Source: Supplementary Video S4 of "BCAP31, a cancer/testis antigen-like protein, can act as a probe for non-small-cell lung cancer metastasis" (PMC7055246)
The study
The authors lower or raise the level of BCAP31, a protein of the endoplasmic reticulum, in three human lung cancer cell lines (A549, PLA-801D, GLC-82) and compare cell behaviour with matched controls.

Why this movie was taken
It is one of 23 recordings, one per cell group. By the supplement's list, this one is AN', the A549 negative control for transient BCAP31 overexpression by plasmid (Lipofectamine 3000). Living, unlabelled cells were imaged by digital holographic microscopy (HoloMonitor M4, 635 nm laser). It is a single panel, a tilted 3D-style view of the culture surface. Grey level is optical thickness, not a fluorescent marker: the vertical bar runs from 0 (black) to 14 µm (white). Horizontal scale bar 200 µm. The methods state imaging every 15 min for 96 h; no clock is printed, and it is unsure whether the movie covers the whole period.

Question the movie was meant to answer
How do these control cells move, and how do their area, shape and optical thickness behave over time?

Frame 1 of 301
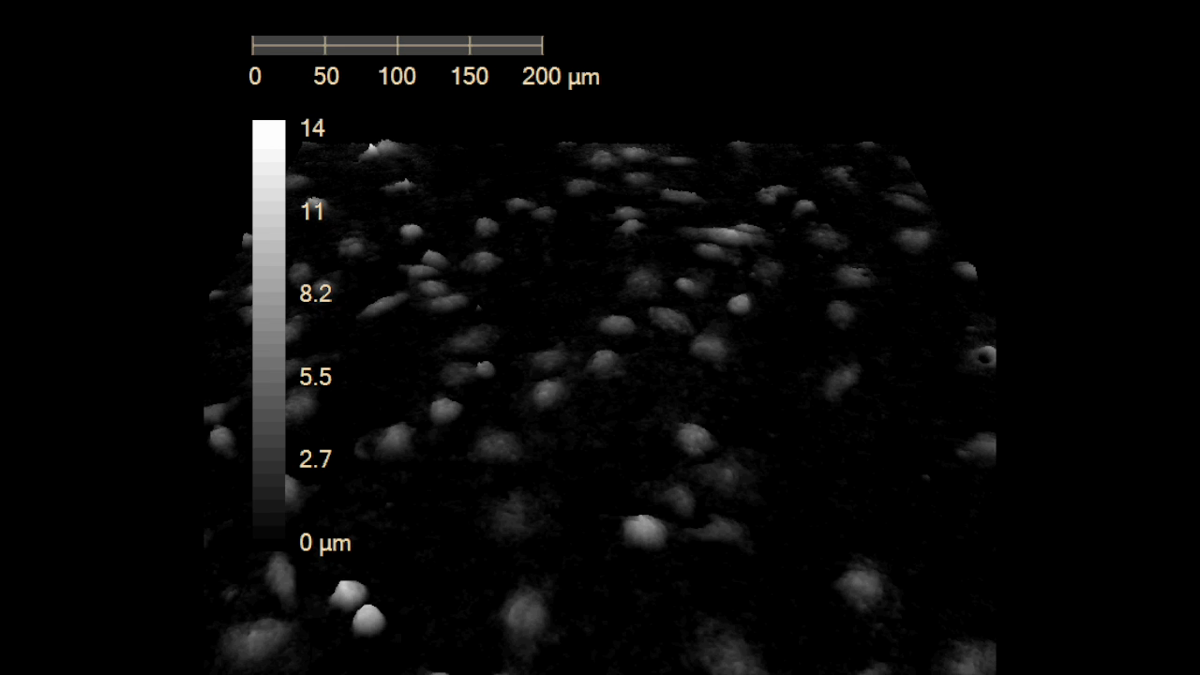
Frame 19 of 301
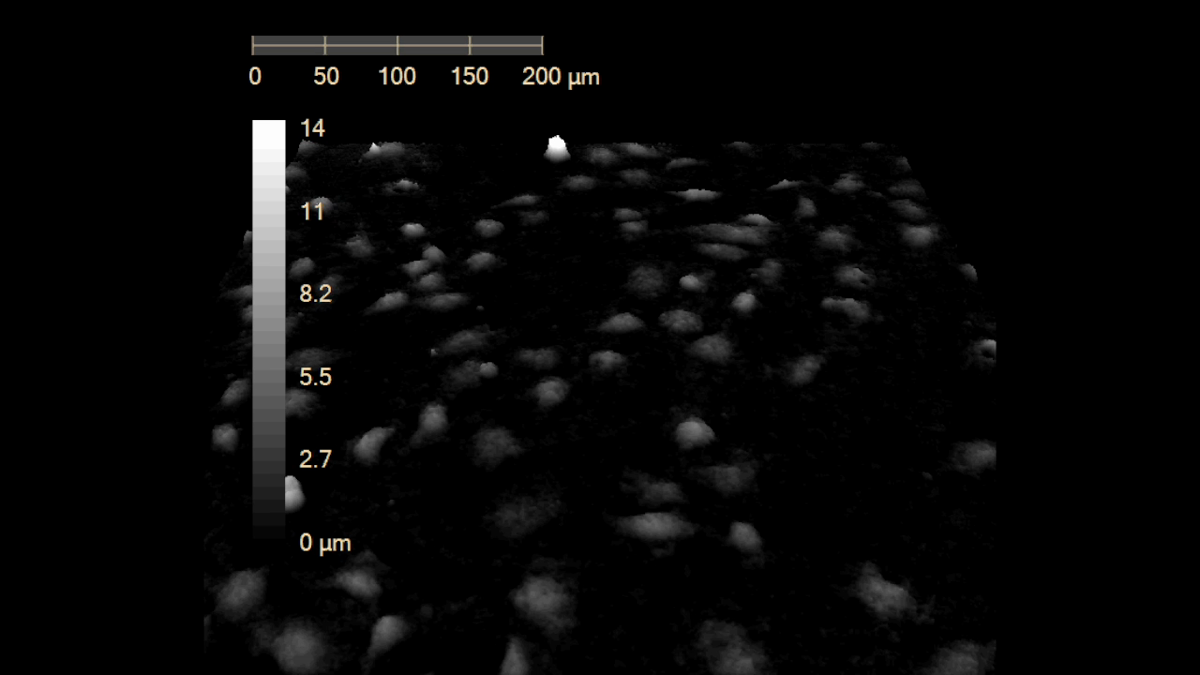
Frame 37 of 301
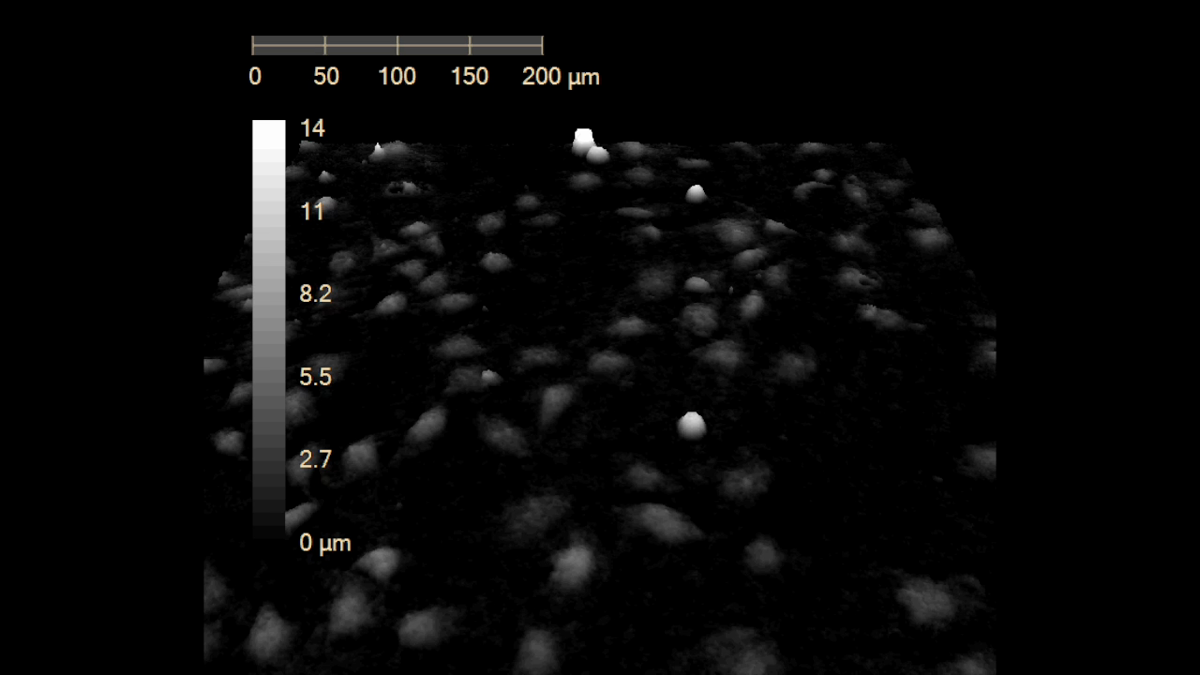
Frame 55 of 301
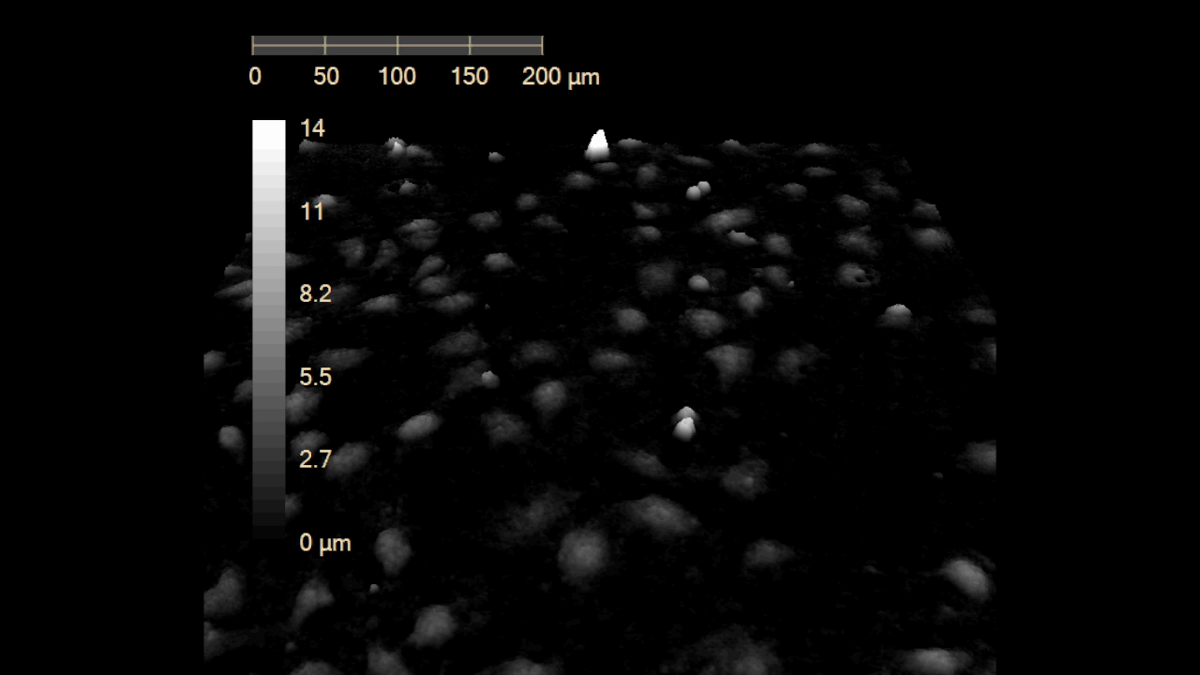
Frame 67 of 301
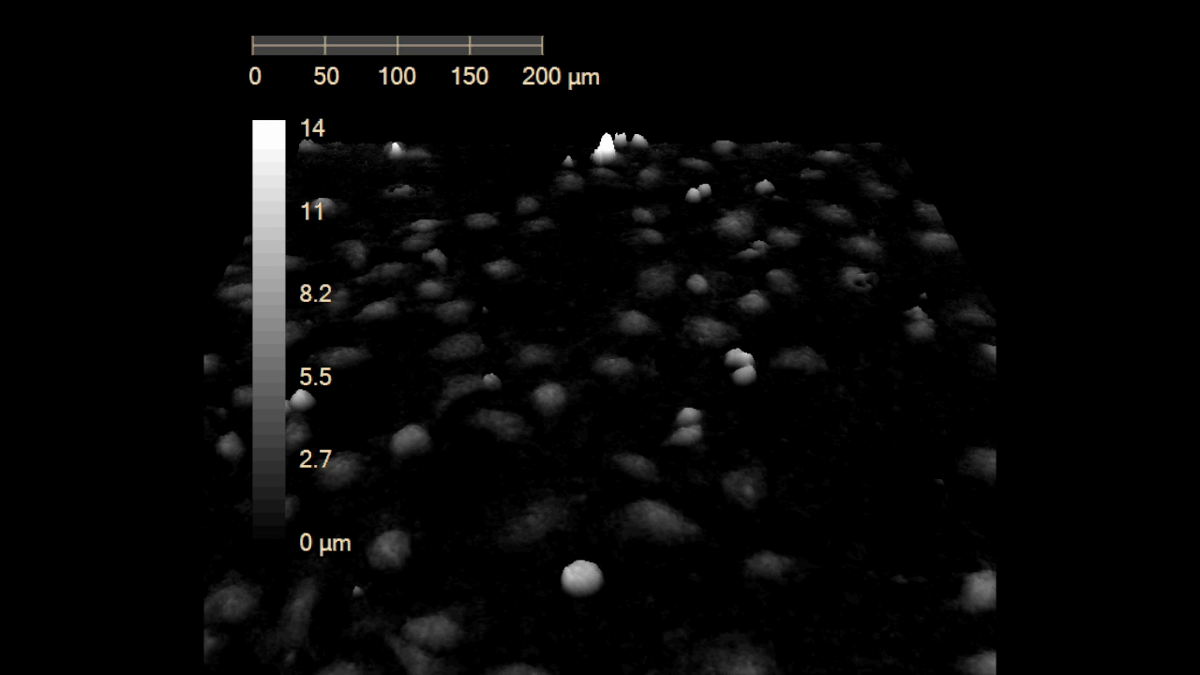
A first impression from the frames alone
Cell number rises while footprint and height per cell fall, so total cell material may barely increase. The notes estimate a 1.6-fold rise in number, a footprint fall from about 500 to 420 µm² and a peak-thickness fall from about 4.6 to 3.5 µm. Footprint times peak, a crude index of cell material, then falls to about 0.64 of its initial value, and times 1.6 gives about 1.0. Taken literally, the cells divided with little net growth. Established cell-cycle behaviour expects growth to match division on average, so a real mismatch would suggest reductive divisions, perhaps a growth restriction or a population enriched in late-cycle cells at the start. Peak times area is not volume, and background subtraction, focus, tilt correction or lost thin lamellae could create the whole effect.

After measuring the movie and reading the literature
Cancer cells multiply slightly faster than measured material
In this one recording cell number rises about 1.5-fold while summed optical thickness rises about 1.25-fold, a shortfall of about 16% per cell whose cause is untested: cells flattening out of the measurement and an early excess of cells about to divide are both possible.

A culture in balanced growth should gain material as fast as it gains cells. The first reader suspected that these A549 control cells became more numerous but flatter and smaller, with almost no net gain. I untilted the view and integrated optical thickness. What cannot be tested comes first: filmed cells carry no cell-cycle marker, the start of filming relative to transfection is not stated, and raw phase maps are unavailable. Cause is therefore open.

The movie holds 51 distinct images, and mitotic rounding lasts one to three of them, so it probably covers half a day to a day. Cell number rises 1.48-fold and total thickness 1.23 to 1.25-fold at three thresholds. The total is not flat, so the strong claim fails; but per cell it falls to 0.84 (0.76-0.95), and to 0.70 for the interphase median (0.61-0.83). The reader's crude product, 0.66 here, is reproducible but exaggerates. Background statistics stay steady.

Other A549-derived movies drift the same way: 5 of 5 are below 1, only AO excludes 1. For the interphase median none of the three others measured excludes 1. No control is shown to lack the decline.

Integrated thickness is not a faithful mass. Daughter pairs read 0.99 of the mother at once (n=22), 0.77 two images later (n=13) and 0.60 after twelve (n=6), and mothers read about 0.6 before rounding. Flattening could therefore remove measured material. In 28 long AN' tracks peak falls, area rises and volume barely changes.

Two findings leave a real growth deficit possible: those 28 tracks show no growth, and AN' daughters do not regain volume, whereas A549 and AS daughters read higher. Against it, mothers do not clearly shrink, though only three late ones were measured, and tracks late in the movie show no growth in 4 of 5 movies.

The supplement suggests a cell-cycle contribution: AN' and AO have 46% and 44% of cells in G2 at 24 h, 17% and 16% at 48 h, against 8 and 11% in the siRNA groups at 24 h. Two of two plasmid movies, and none of four others, have intervals below 1 for total material. But intervals overlap, ALN' is 0.87, AO's interphase median is 0.93, and the AN' size distribution shifts as a whole. Holography is known to report G2/M and G1 arrest as phase-volume shifts (PMC4160194).

Verdict: a shortfall of measured material per cell is seen in this movie; its size depends on which cells are counted, and its cause is not settled. Interest is low to modest.

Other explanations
1. Wholly flattening and measurement loss (about 33%). For: non-conservation; long AN' tracks lose peak (-0.29 log units per 50 images) and gain area (+0.19) with volume -0.06 (28 tracks); 5 of 5 other movies drift the same way. Against: background stable, threshold makes no difference, and parental A549 covered area grew x1.58 by the Vlow/A measure yet per-cell thickness fell only to 0.93.
2. Real growth deficit or reductive division (about 15%). For: 28 AN' tracks show no growth, slope -0.0027 ± 0.0020 per image, whereas means are positive in the other 4 movies tracked (though AN, 0.0012 ± 0.0025, is compatible with zero); AN' daughters do not regain volume within 12 images, while A549 (0.89) and AS (0.86) read higher. Against: total material rises 1.25-fold; mothers are not clearly smaller later (2552, 3127, 2730; n=6, 10, 3), a weak test with 3 late mothers. Tracks that begin late show no growth in 4 of 5 movies, so absence of growth is not special to AN'.
3. Counting or field-edge bias (about 7%). For: flat cells may be split by the detector; no flux correction at the edges. Against: two detector scales agree (1.48, 1.51), and segmented per-cell volume also falls.

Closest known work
PMC4160194 (opened in passages): holography of L929 cells; drug-induced G2/M arrest raises and G1 arrest lowers average phase volume, checked by flow cytometry. Same: average phase volume follows cell-cycle mix. What is left as new: only a possible example in plasmid-lipofected A549 controls over time, not demonstrated. PMC7055246 (source, opened). Seen only as search excerpts, not opened: PMC2749834 (c-Myc uncouples cell size from proliferation in CHO cells) and PMC7062696 (dry mass and cell cycle in single cells).

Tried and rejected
Footprint times peak as a mass index: it exaggerates the fall (0.66, against 0.70 for interphase volume and 0.84 for all material).
Persistent bright objects as fixed references: the two followed change brightness and the trackers drift to neighbours, so the reader's 'non-dividing reference object' test failed to give an answer.
Rounded against spread cells as absolute mass: tall cells are inflated in the tilted view.
Mother-daughter conservation as a calibration: usable only at the instant of division; 15 of 19 AN' events fall in 0.85-1.15, and 4 do not (0.71, 0.81, 1.45, 1.71), probably mispaired or still-rounding cells.
ALN' as a clean control: clumped, and its bar reads 13 while I scaled it as 14, which slightly shifts its thresholds.
AS and ALN' interphase medians were not measured.

